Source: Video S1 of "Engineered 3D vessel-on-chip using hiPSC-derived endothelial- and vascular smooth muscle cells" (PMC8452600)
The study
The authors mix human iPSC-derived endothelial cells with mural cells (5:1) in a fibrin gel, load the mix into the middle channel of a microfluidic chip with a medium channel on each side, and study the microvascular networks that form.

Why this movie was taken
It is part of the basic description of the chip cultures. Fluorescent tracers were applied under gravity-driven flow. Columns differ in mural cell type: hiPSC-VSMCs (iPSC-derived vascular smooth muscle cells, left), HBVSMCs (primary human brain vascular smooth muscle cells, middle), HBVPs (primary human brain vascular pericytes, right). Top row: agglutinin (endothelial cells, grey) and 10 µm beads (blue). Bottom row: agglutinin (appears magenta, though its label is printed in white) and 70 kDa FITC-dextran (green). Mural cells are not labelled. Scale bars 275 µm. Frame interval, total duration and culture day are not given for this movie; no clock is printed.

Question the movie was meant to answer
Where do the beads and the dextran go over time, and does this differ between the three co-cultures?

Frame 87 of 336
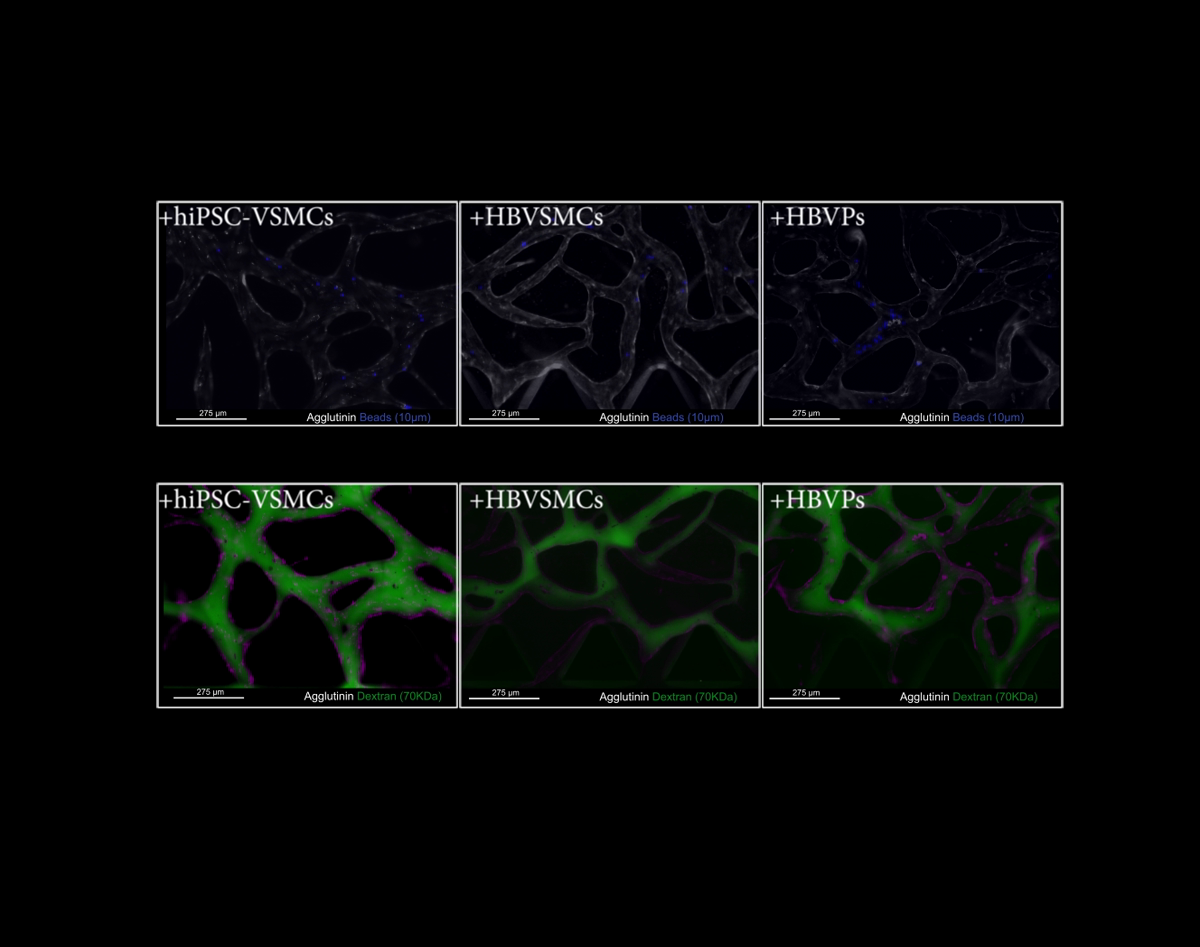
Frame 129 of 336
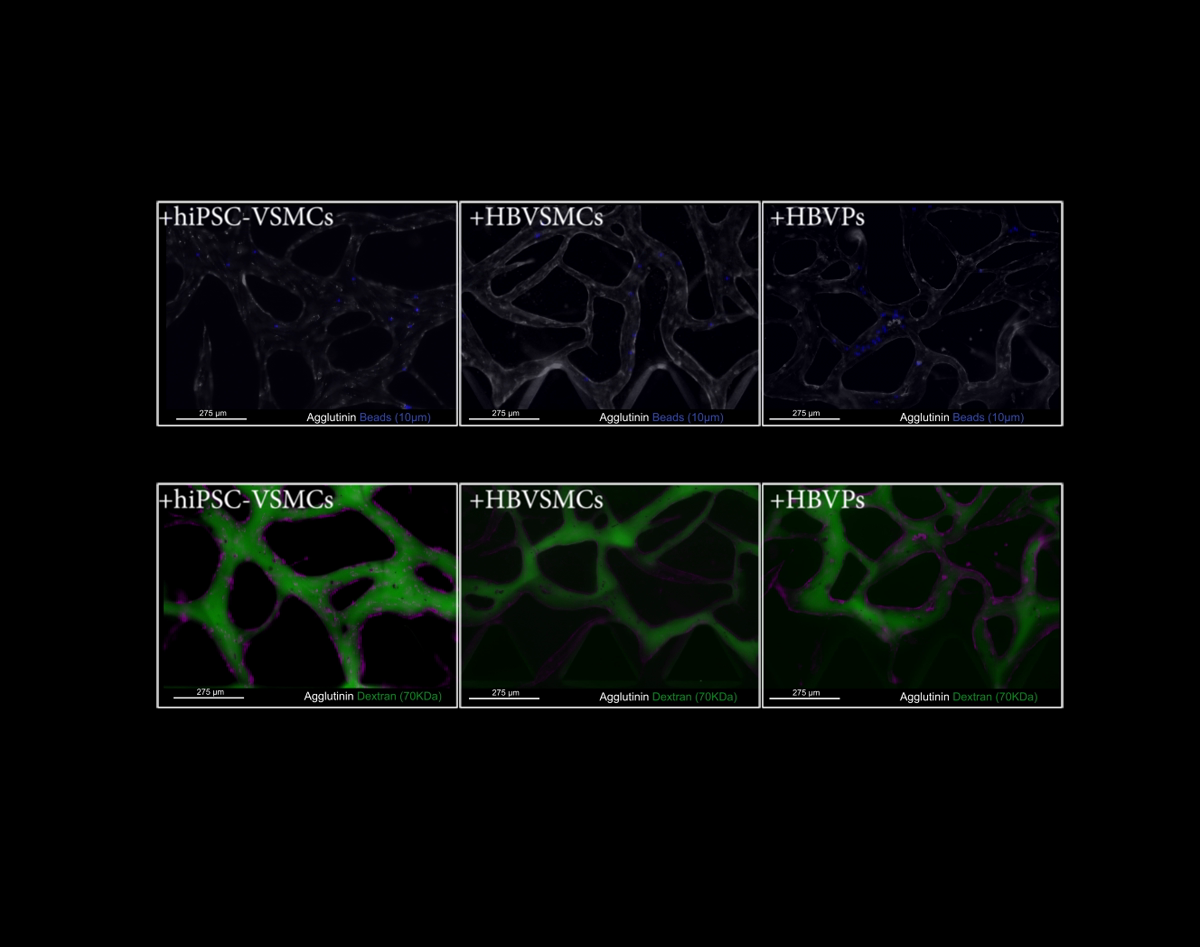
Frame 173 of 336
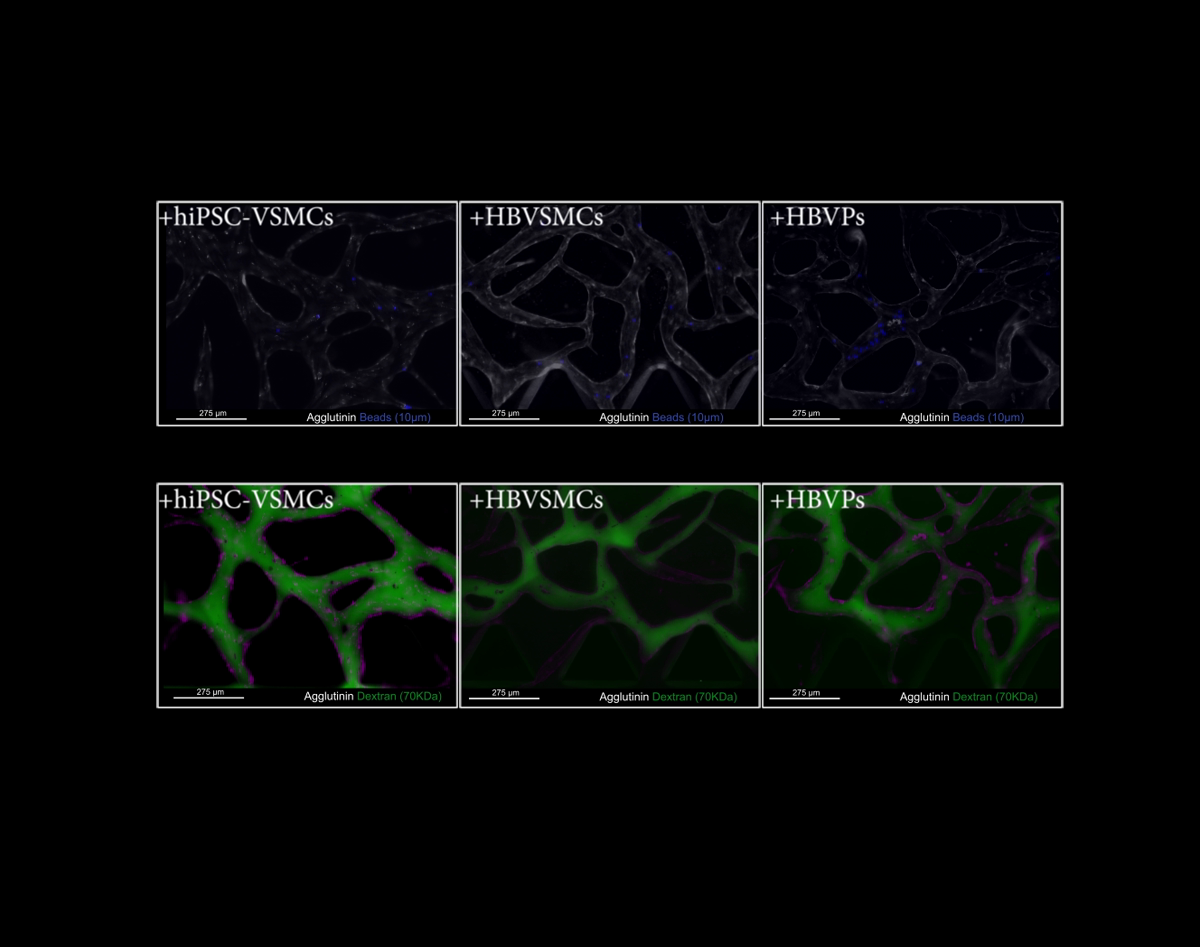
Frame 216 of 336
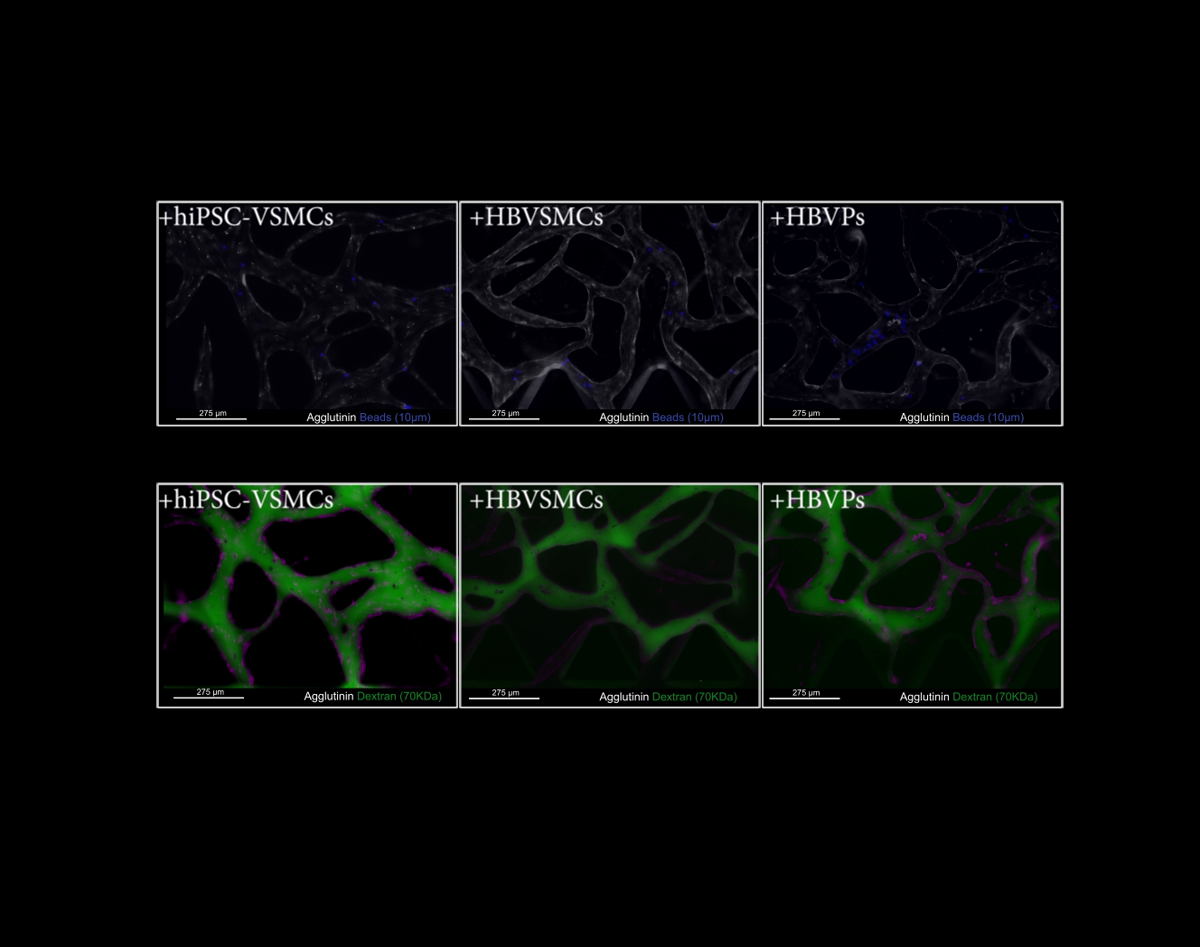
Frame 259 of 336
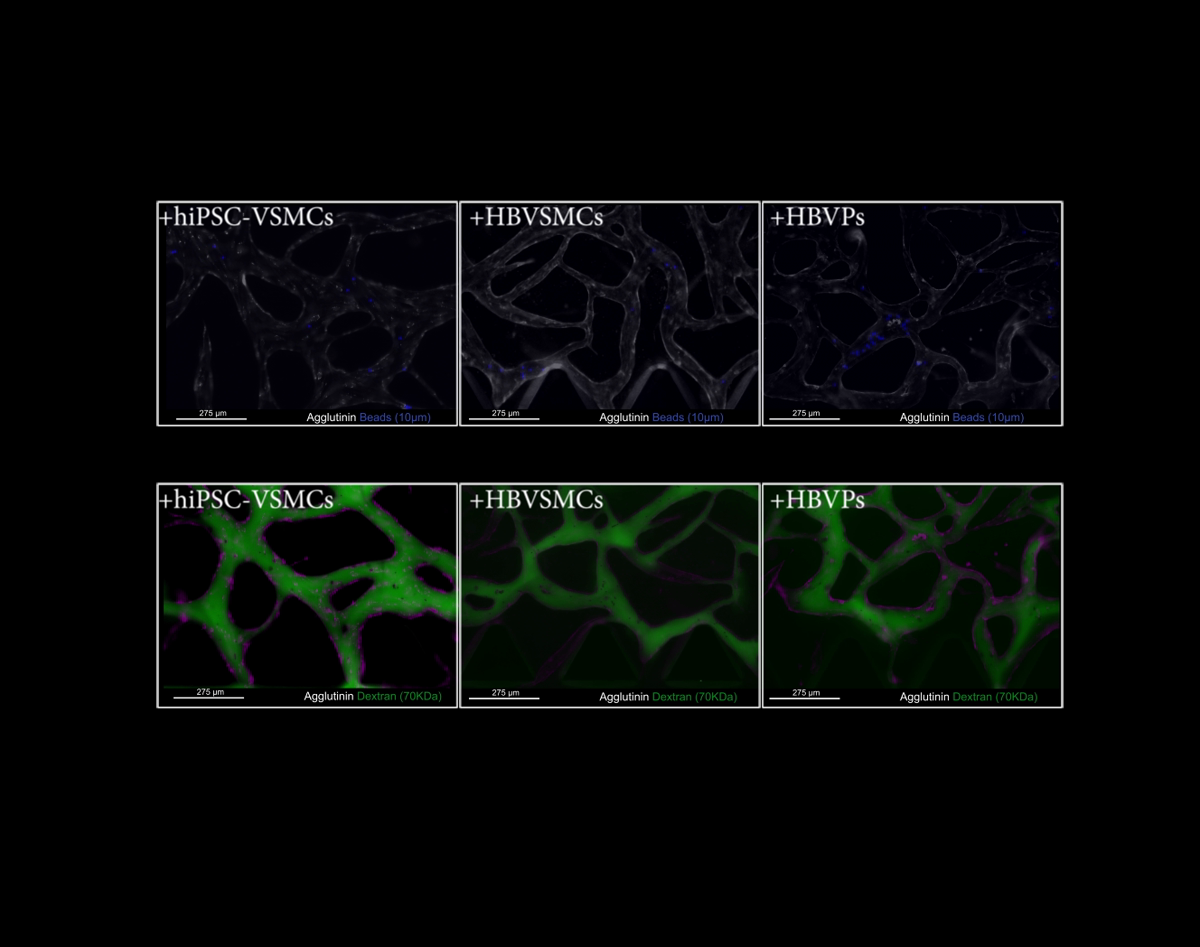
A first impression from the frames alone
One spreading dextran plume in an otherwise tight-looking network: probable leak at a sprout-like corner. Seen: dextran glow beside this one thin branch brightens and reaches farther into the gel (to about 50 µm at a quarter of its peak by the end, about twice the starting distance, per the notes), while the vessel just above brightens without widening and other gel barely changes. The matching bead recording shows a thin endothelial process at this corner. Known: 70 kDa dextran is largely held back by continuous endothelial junctions, and junctions are remodelled at sprouts. Inference: barrier failure here is a local, cell-scale event, not a property of the whole network, so one average permeability value would hide it. Out-of-focus lumen that fills slowly remains a real alternative.

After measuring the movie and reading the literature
Local dextran leak in a seemingly tight network
In one lab-grown vessel network dye very probably leaks into the gel along about 0.1 mm of one thin branch, but a second, weaker leak-like spread lies beside an ordinary vessel wall and the main one does not start at the small cell process, so neither its uniqueness nor its link to sprouting holds.

Two parts of the finding fail. The plume is not alone: inside the closed loop of the same network, gel along the right wall brightens outward while the vessel beside it dims. That is a weaker candidate, about 60% likely to be a leak. And the proposed cause is not supported: the main glow is present at frame 1 and strongest about 110 µm from the thin process, reaching process level only about half-way through; the second site has no visible process. The process is seen in the dextran recording itself; the bead panel shows a different network (template correlation 0.19-0.30 against 0.98).

What holds is the main plume, 1 site in 1 recording. Beside the thin right-hand branch the quarter-peak distance doubles from 21 to 45 µm, half-rise times lengthen outward, and signal outside the branch grows about 36-fold while the lumen grows about 4.5-fold. Nothing drifts. Three named control walls keep nearly constant width, but that measure misses the weaker site, so it does not prove them tight. Outward lag also occurs in slowly filling lumens.

The serious rival is an out-of-focus lumen, since imaging is widefield. Endothelial label argues against it: 12 of 16 plume tiles carry almost none for their dextran, against 11 of 97 elsewhere, and 8 of those 11 are the plume's own tail or the loop candidate. Four plume tiles carry more, the red baseline is uneven, and one HBVP vessel rim is also low. I keep about 85% for a leak. A z-stack is needed and does not exist here. Junctions and mural cells are unstained, so incomplete fusion, cell loss, a junction gap and missing mural cover cannot be separated.

The paper describes leakage only without mural cells and marks similar glows in Figure S1I; Figures 1D-E show no plume. Focal leaks are already counted in engineered brain microvessels (PMC10623725). The nearest result, PMC6510881, films growing dextran spots at sprout tips that close after connection. What remains new is small: a leak in a branch already connected at both ends, in a mural co-culture, beside a probable second. The idea that leak is local survives for this field but is not new. It is a useful quality-control example. Decisive test: z-stacks with 70 kDa and much larger dextran, then VE-cadherin and mural staining at the same sites.

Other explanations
(a) Out-of-focus or unlabelled lumen filling late: about 10% for the main plume. For: widefield imaging; slow filling inside real lumens gives the same outward lag; 4 of 16 plume tiles carry label above the 0.15 cut. Against: 12 of 16 do not, the outer edge is graded and still growing at the end. About 30-40% for the loop candidate, whose neighbouring vessels fill late.
(b) Blur or scatter of a brightening branch: about 2% (main). Against: one-sided, inner wall stays sharp, accumulates faster than its source. More possible at the loop, though its lumen dims while the gel brightens.
(c) Drift, focus change, compression: about 1%. Zero shift; small codec-like steps about every 22 frames.
(d) Dextran from the medium channel: about 2%. Gel beyond the plume stays at 9.5-10.7; other compartments do rise slowly, so a diffuse background exists.
(e) Given a leak, a process- or sprout-specific opening: about 10-15%, lowered from my first version. For: a process lies inside the late plume; sprout-tip leak is known. Against: timing, position and the second site. Incomplete fusion, cell loss, a junction gap or missing mural cover fit as well and cannot be told apart.

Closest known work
NEAREST: PMC6510881 (opened): 150 kDa dextran leaks as spots from tips of sprouts not yet connected, spots grow over 9 min, and leak stops after connection. Same: local growing plume at new endothelium. Different and left as new: the branch here is connected at both ends, in a mural-cell co-culture, and its plume starts away from a process.
PMC10623725 (opened): focal leaks counted per cm along iPSC-derived brain microvessels, separately from permeability. This already holds the general idea that leak is local and an average hides it. Different: single tubes, antibodies.
PMC11252484 (opened): same kind of chip; local endothelial disruptions with astrocytes (not in double culture), 70 kDa dextran and a permeability coefficient. No single plume followed in the passages read.
PMC3131402 (opened): immature capillaries admit 70 kDa dextran, mature ones exclude it, depending on stromal cell; bulk readout.
PMC8452600 Figure S1I (source): focal glows without mural cells.

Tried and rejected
My first claim that no second spread existed was wrong: the tile test exposed the loop candidate. Automated wall-by-wall widening flags many points (95th percentile growth 4 px in HBVSMC, 1.5 px in HBVP), mixed with late-filling or fading lumen edges, so it cannot rank the plume. Quarter-peak width misses the weaker site, so constant width does not prove a tight wall. Rank-1 test and outward lag are not specific. HBVP rim with low label: outer values rise modestly (about 16 to 20-25) together with a brightening lumen; left unresolved. Bead tracking for a clock: unstable with few beads, dropped. Bead panel as matched view: rejected. Diffusion constant: order of magnitude only.

